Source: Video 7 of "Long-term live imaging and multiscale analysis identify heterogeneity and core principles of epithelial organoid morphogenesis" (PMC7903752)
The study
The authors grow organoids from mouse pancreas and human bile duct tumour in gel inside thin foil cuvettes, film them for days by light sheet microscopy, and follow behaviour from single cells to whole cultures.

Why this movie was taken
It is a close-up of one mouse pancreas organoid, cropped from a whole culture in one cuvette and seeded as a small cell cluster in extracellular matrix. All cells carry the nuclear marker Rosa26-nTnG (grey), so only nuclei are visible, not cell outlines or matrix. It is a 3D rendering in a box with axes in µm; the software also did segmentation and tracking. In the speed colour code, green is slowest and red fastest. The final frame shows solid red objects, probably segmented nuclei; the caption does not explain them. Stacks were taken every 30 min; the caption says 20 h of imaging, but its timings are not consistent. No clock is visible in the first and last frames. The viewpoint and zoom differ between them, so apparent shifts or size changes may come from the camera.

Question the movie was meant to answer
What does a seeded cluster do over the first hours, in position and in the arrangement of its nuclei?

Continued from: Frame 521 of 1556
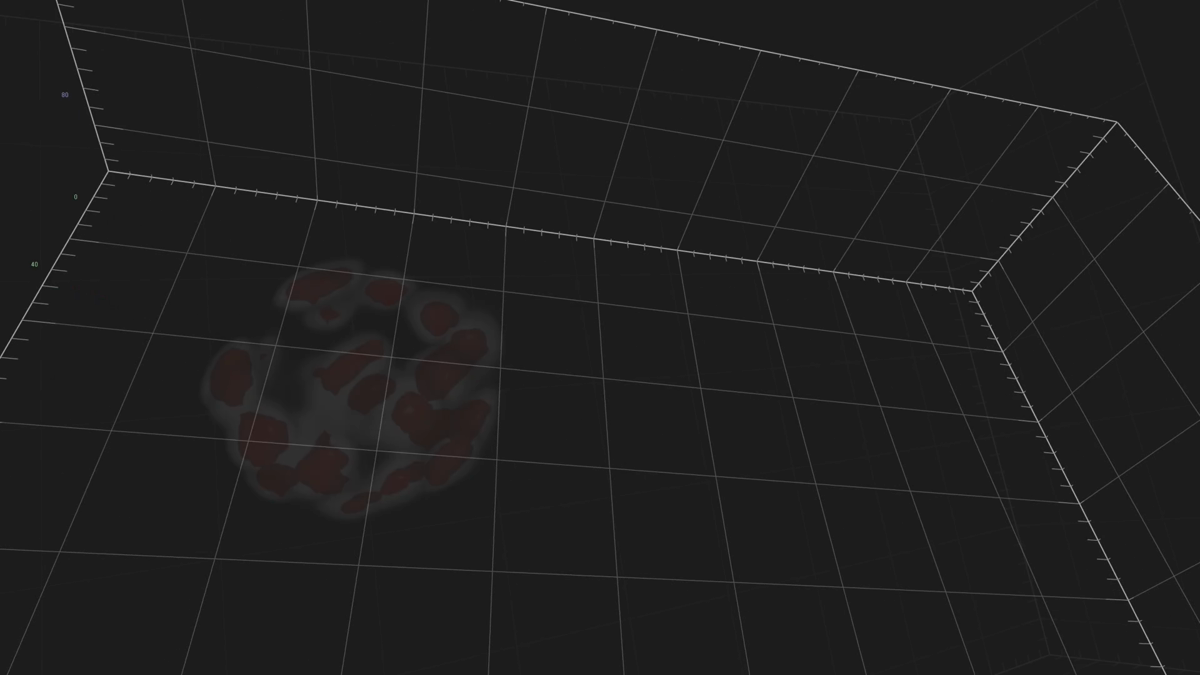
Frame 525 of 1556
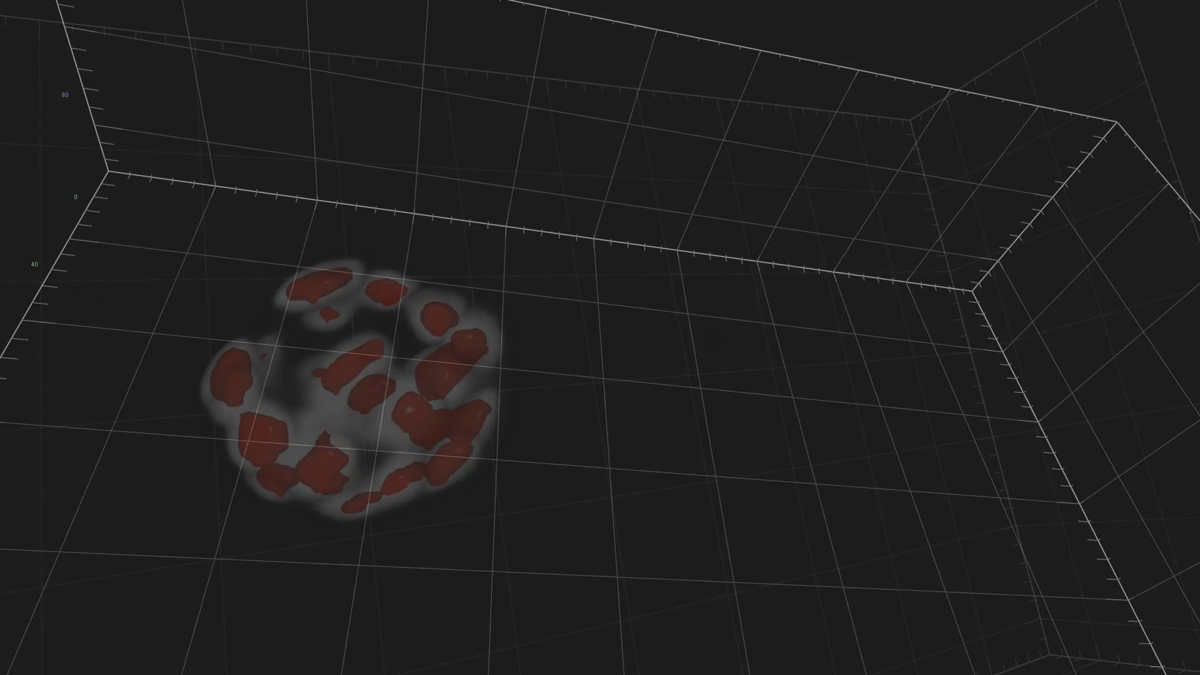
The organoid does not change here: every nucleus keeps its place, outline and neighbours while the nTnG signal and the solid objects brighten together, so this is one moment of the culture fading in, with no cell movement or division.

The clearer view does refine how the cells are packed. The pockets between the upper rim nuclei and the central ones stay dark as the surrounding signal brightens, so they are probably truly free of nuclei, not filled with nuclei too dim to see. Cytoplasm of cells lining the rim, or an early lumen, could occupy them, and the nuclei lying across the middle still prevent a choice.

Lobed objects on the crowded side probably join two or three touching nuclei, so the cell count there may be too low. The small object below the upper rim sits inside a wider nTnG halo, which suggests a partly segmented nucleus more than a fragment of a dying cell.

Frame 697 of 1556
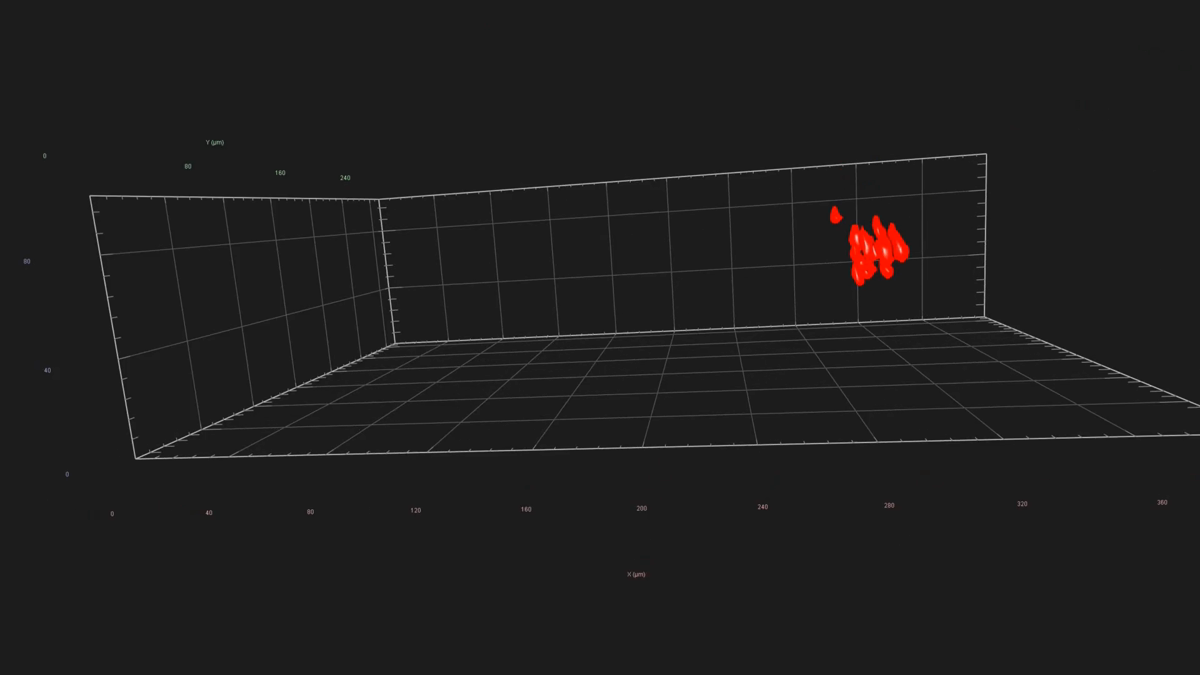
The organoid first holds still as a packed body, and its migration is then probably replayed backward with only the segmented nuclei shown. Even at full nTnG brightness the pockets below the upper rim stay dark, strengthening the case that they lack nuclei, though not that they are lumen.

After a cut to another stage, a ball with a distant lone nucleus becomes a chain, then a stalked cluster, then a compact group with one nucleus close by. This reverses the earlier order, so it is not a second collapse.

The segmentation shows that, midway, the cells travel nearly in single file: roughly eight objects, some touching, with the lone nucleus well behind. That is close to the seed's count, so cell rearrangement could produce the chain without division. Followers probably stay linked through unmarked cytoplasm and cadherin junctions across the gaps.

At the end the nuclei look like parallel upright spindles, probably because of optical stretching in depth, so this is not evidence of columnar cells.

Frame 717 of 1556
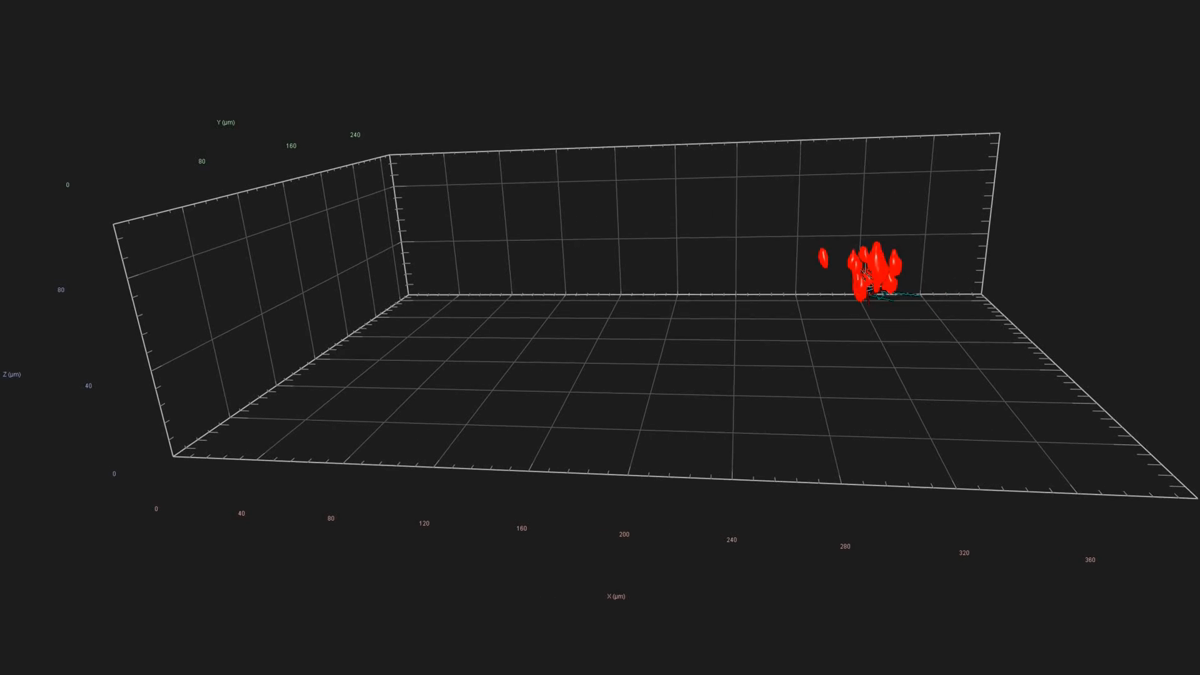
The seeded cells are rearranging while the group starts to creep away from its end of the box. Playback has probably restarted forward near the beginning: two neighbouring groups of nuclei close into one compact body, loosen again, and then a separate nucleus lies about 30 µm ahead. Tracks now grow around and behind the body. Once the view steadies, the body shifts only about 10 µm, so this stage is slow. The track shades are a poor guide to speed, because the longest straight step beside the body, of about 20 µm, carries the slow shade. Tangled segments among the nuclei suggest local jostling, probably driven by protrusion and by adhesions being remade, before directed migration. Segmentation merging or splitting touching nuclei could also produce part of the changing outline.

No track visibly joins the separate nucleus to the body. This weakly favours a neighbour coming into view over a scout that left, unless tracking missed the link. It is far closer than the distant nucleus that the chain approached in the unsegmented views, so the two should not be equated.

The nuclei still look stretched along the depth axis from this new angle, supporting an optical cause.

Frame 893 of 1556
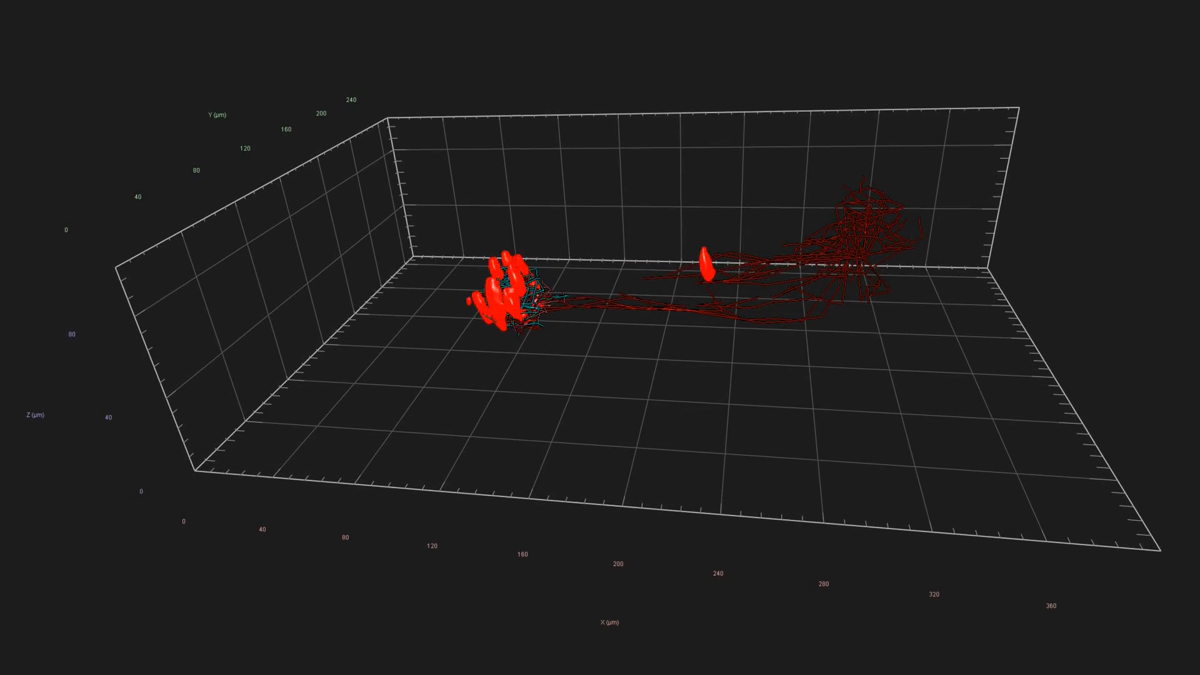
The organoid switches from local jostling to fast collective migration and back, and this forward pass records the paths. The cells first shuttle within their starting area, leaving a dense tangle, then pull out into a single file of about eight segmented nuclei. Most of the roughly 150–200 µm journey falls in this short chain phase. The long, nearly parallel tracks suggest that followers reuse a few paths, perhaps matrix channels opened or remodelled by the leaders, while junctions keep them together. Once the ball forms, its nuclei take only short steps on one spot, which shows the slowdown better than the colour code does: the tangle lost its slow shade at a single step, and jostling and running paths later share one dark shade.

The lone nucleus sits on one track bundle leading from the tangle, supporting an origin in the cluster and later detachment.

On arrival, the nuclei briefly ring a nucleus-free centre, then crowd together again as the ball shifts slightly. An early lumen is possible, but the arrangement is unstable, and the short, tangled tracks fit either neighbour exchange or rotation.

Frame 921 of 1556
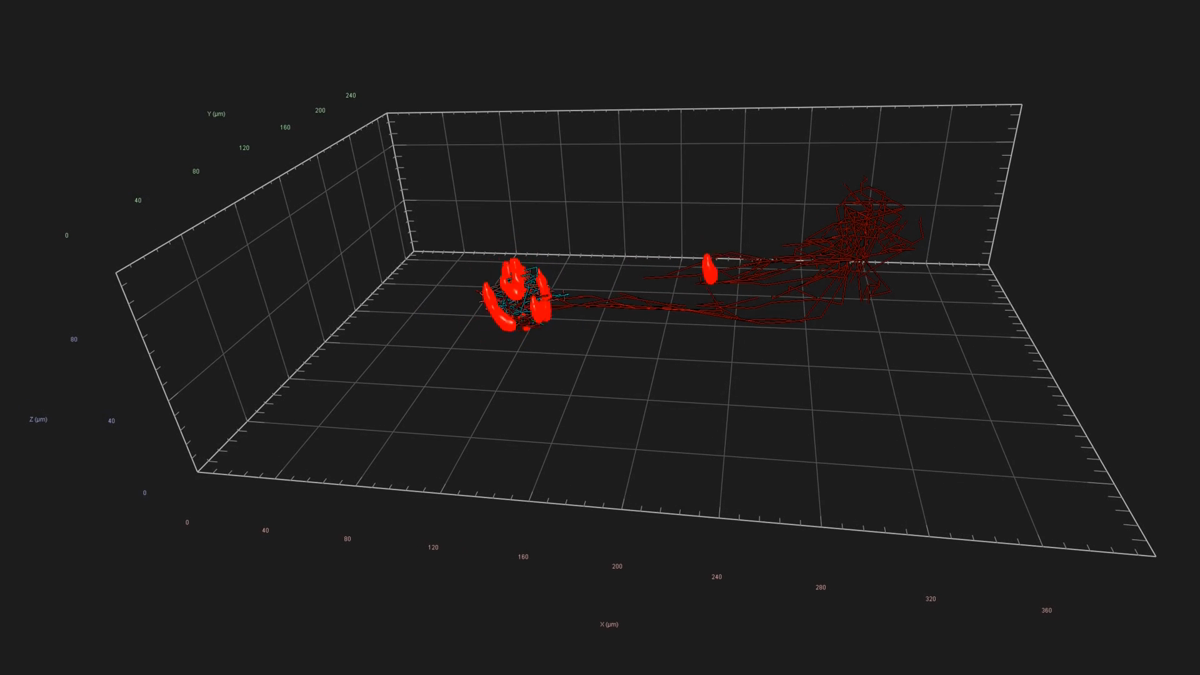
The organoid probably develops further toward a hollow shell, then playback runs backward, so its closing return to a smaller ring is not shrinkage. In forward order, the packed nuclei spread around a nucleus-free centre. After a stage with almost no segmented nuclei, they form a fuller ring and then a wider one, with well over a dozen objects and a gap inside. Polarising cells secreting fluid into a lumen could push nuclei outward, and division could add cells. However, some nuclei still lie across the middle, and neither a lumen nor a mitosis is resolved.

The near-empty stage recurs identically on the way back, so it probably belongs to the recorded series as a dim time point, not to cell loss. Earlier tracks vanish there and only short new ones follow, so tracking cannot tell which founders built the later shell.

The lone nucleus is segmented even at the dim stage but not in the fuller organoid, making dimness a poor explanation for its absence; its fate remains unknown.

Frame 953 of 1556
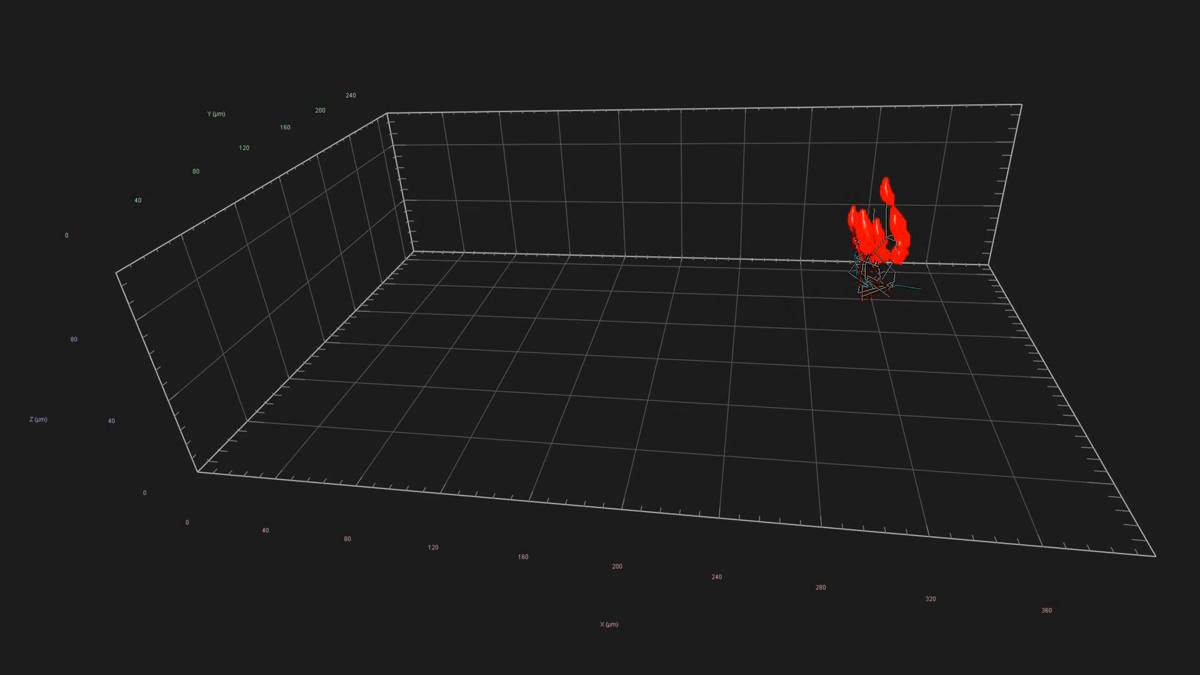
The organoid is not returning to its seed. Playback is probably still reversed, because the tracks shorten and vanish as the ball becomes a chain and then a compact group at its starting end. In biological order, the cells jostle locally, stream out as a chain, gather into a small cluster, and then spread apart around a nucleus-free centre.

The shortened tracks show what preceded the journey. Even at the early stages they form a tangle extending beyond one side of the nuclei, so the group had probably already shifted by about one body width. Its cells were not simply waiting; they were probably testing the matrix with protrusions and remaking adhesions before the fast run, although linking errors can add false zigzags.

One nucleus stands out from the packed body at the early stages, and thin tracks run between it and the group, so cells probably move in and out along this side. They do not settle whether that cell came from the cluster or joined it, because tracks are dropped and whole paths change shade from one stage to the next, which limits how far any single link can be trusted.

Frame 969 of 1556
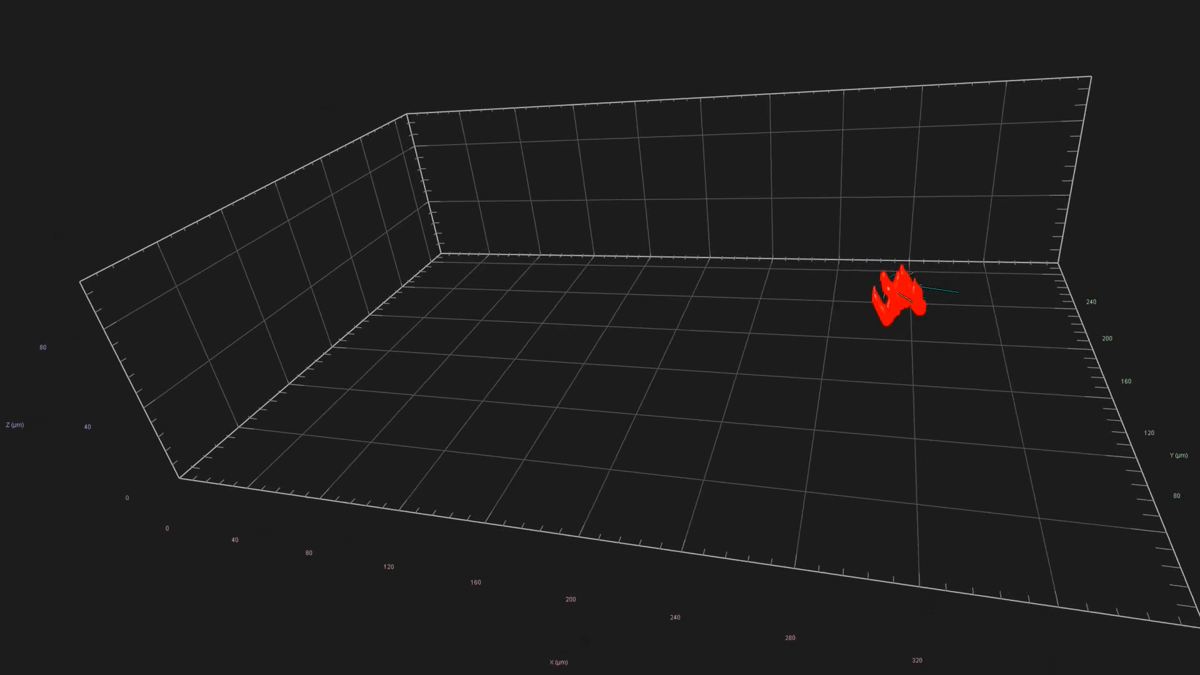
The seeded cells are drawing together into one compact body, because playback has probably jumped back to the start and turned forward again: the tracks vanish, and the loose cluster reappears as two close groups with a small object on each side. The groups close up within the first steps, then loosen into a notched body without leaving their starting area. Repeated contact through protrusions and cadherin junctions, balanced against grip on the matrix, probably produces this unstable compaction before the fast run.

One new detail is a thin, straight track that stays fixed, running from the body to about where one outlying object lay. It suggests that cell joined the cluster in a single early move of roughly 20–30 µm, so the seed may gather neighbours as well as rearrange its own cells. A wrong link between two nuclei could draw the same line.

A small object beside the body comes and goes, so it may be a nucleus intermittently merged by segmentation rather than a cell leaving or dying.

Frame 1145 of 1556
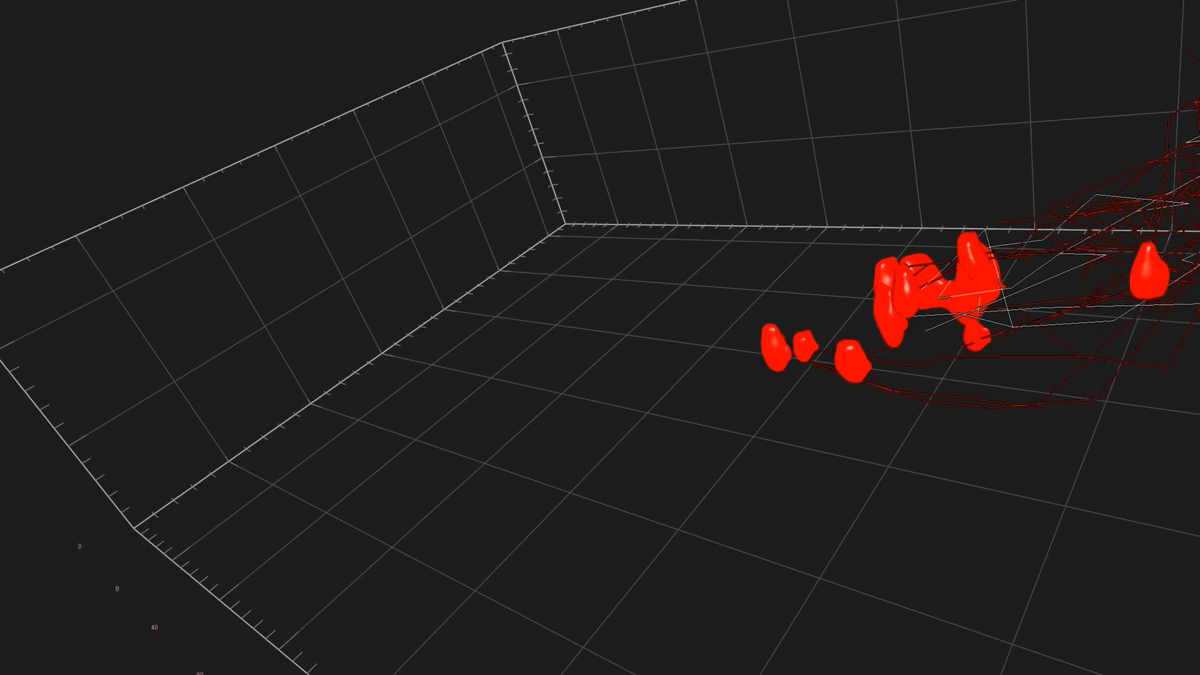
The seed explores locally, changes direction, then launches its run; this is a repeat forward pass from a closer view. Jagged tracks pile up first beneath the nuclei, then on the side the body has just left, so the group wanders away and turns before committing. Cells are probably extending competing protrusions until one side gains a stable grip and polarises as the front.

The run is led by separated nuclei. A small nucleus sits apart from the body before departure, possibly a leader, and soon one nucleus is well ahead, with two or three later. Smooth tracks extend from front nuclei back toward the tangle, by a lower route than the main bundle. This favours leaders coming from the cluster, unless tracks were misjoined. It does not test what became of the distant nucleus seen ahead in the unsegmented views, because no object is segmented there in this pass.

From this angle the followers travel as a staggered stream, some abreast, so my "single file" was partly viewpoint. Behind the leaders they draw into a lobed body, while the lone nucleus is left along the tracks.

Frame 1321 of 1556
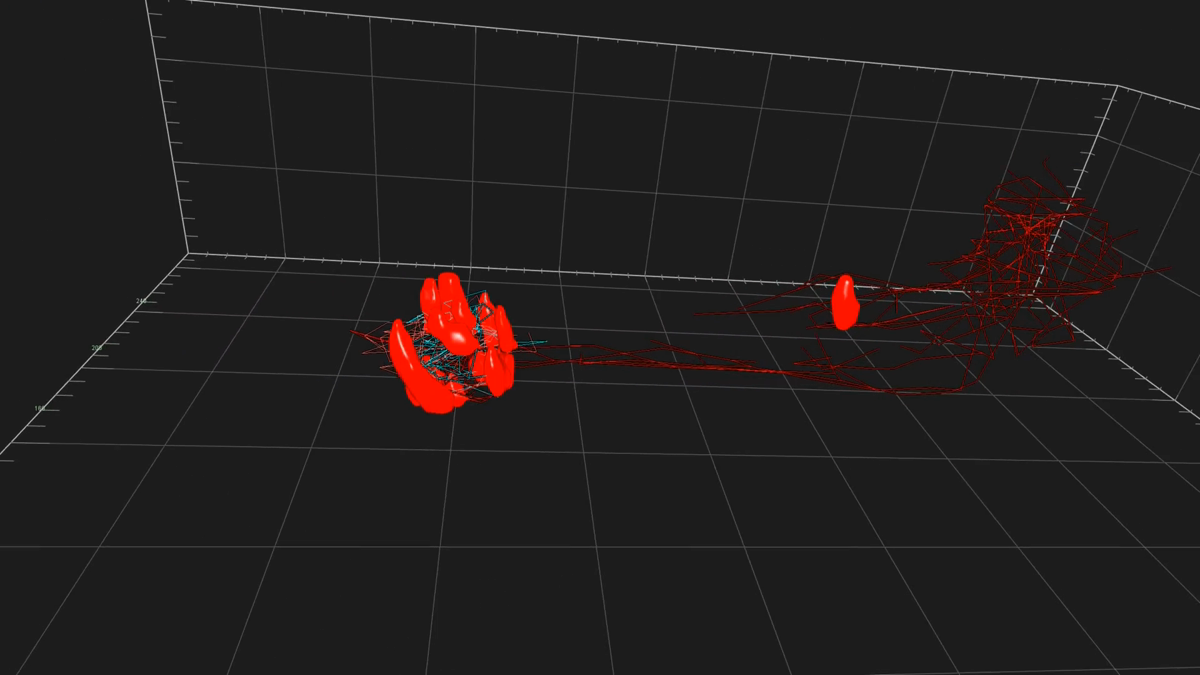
The organoid finishes its run and changes from a travelling chain into a ball whose nuclei surround a central gap. About seven or eight segmented nuclei advance in an overlapping file; the front packs first, the last followers close up, and then travel nearly stops. The tracks narrow into one main bundle continuous with the leaders' lower route, so followers probably converge on a path the leaders opened or remodelled. Fresh tracks reach slightly beyond the ball, which suggests that front cells overshot and were drawn back, probably by actomyosin tension through junctions.

The lone nucleus stays beside a separate, upper set of tracks. Its cell may have lost contact where the routes diverged.

Inside the ball, many short tracks cross the gap rather than following its rim. This favours nuclei exchanging places through the middle over a stable lumen or simple rotation, although with 30 min sampling, linking errors or turning cells could also draw such chords. More objects are visible than in the chain, but separation of touching nuclei could explain this without division.

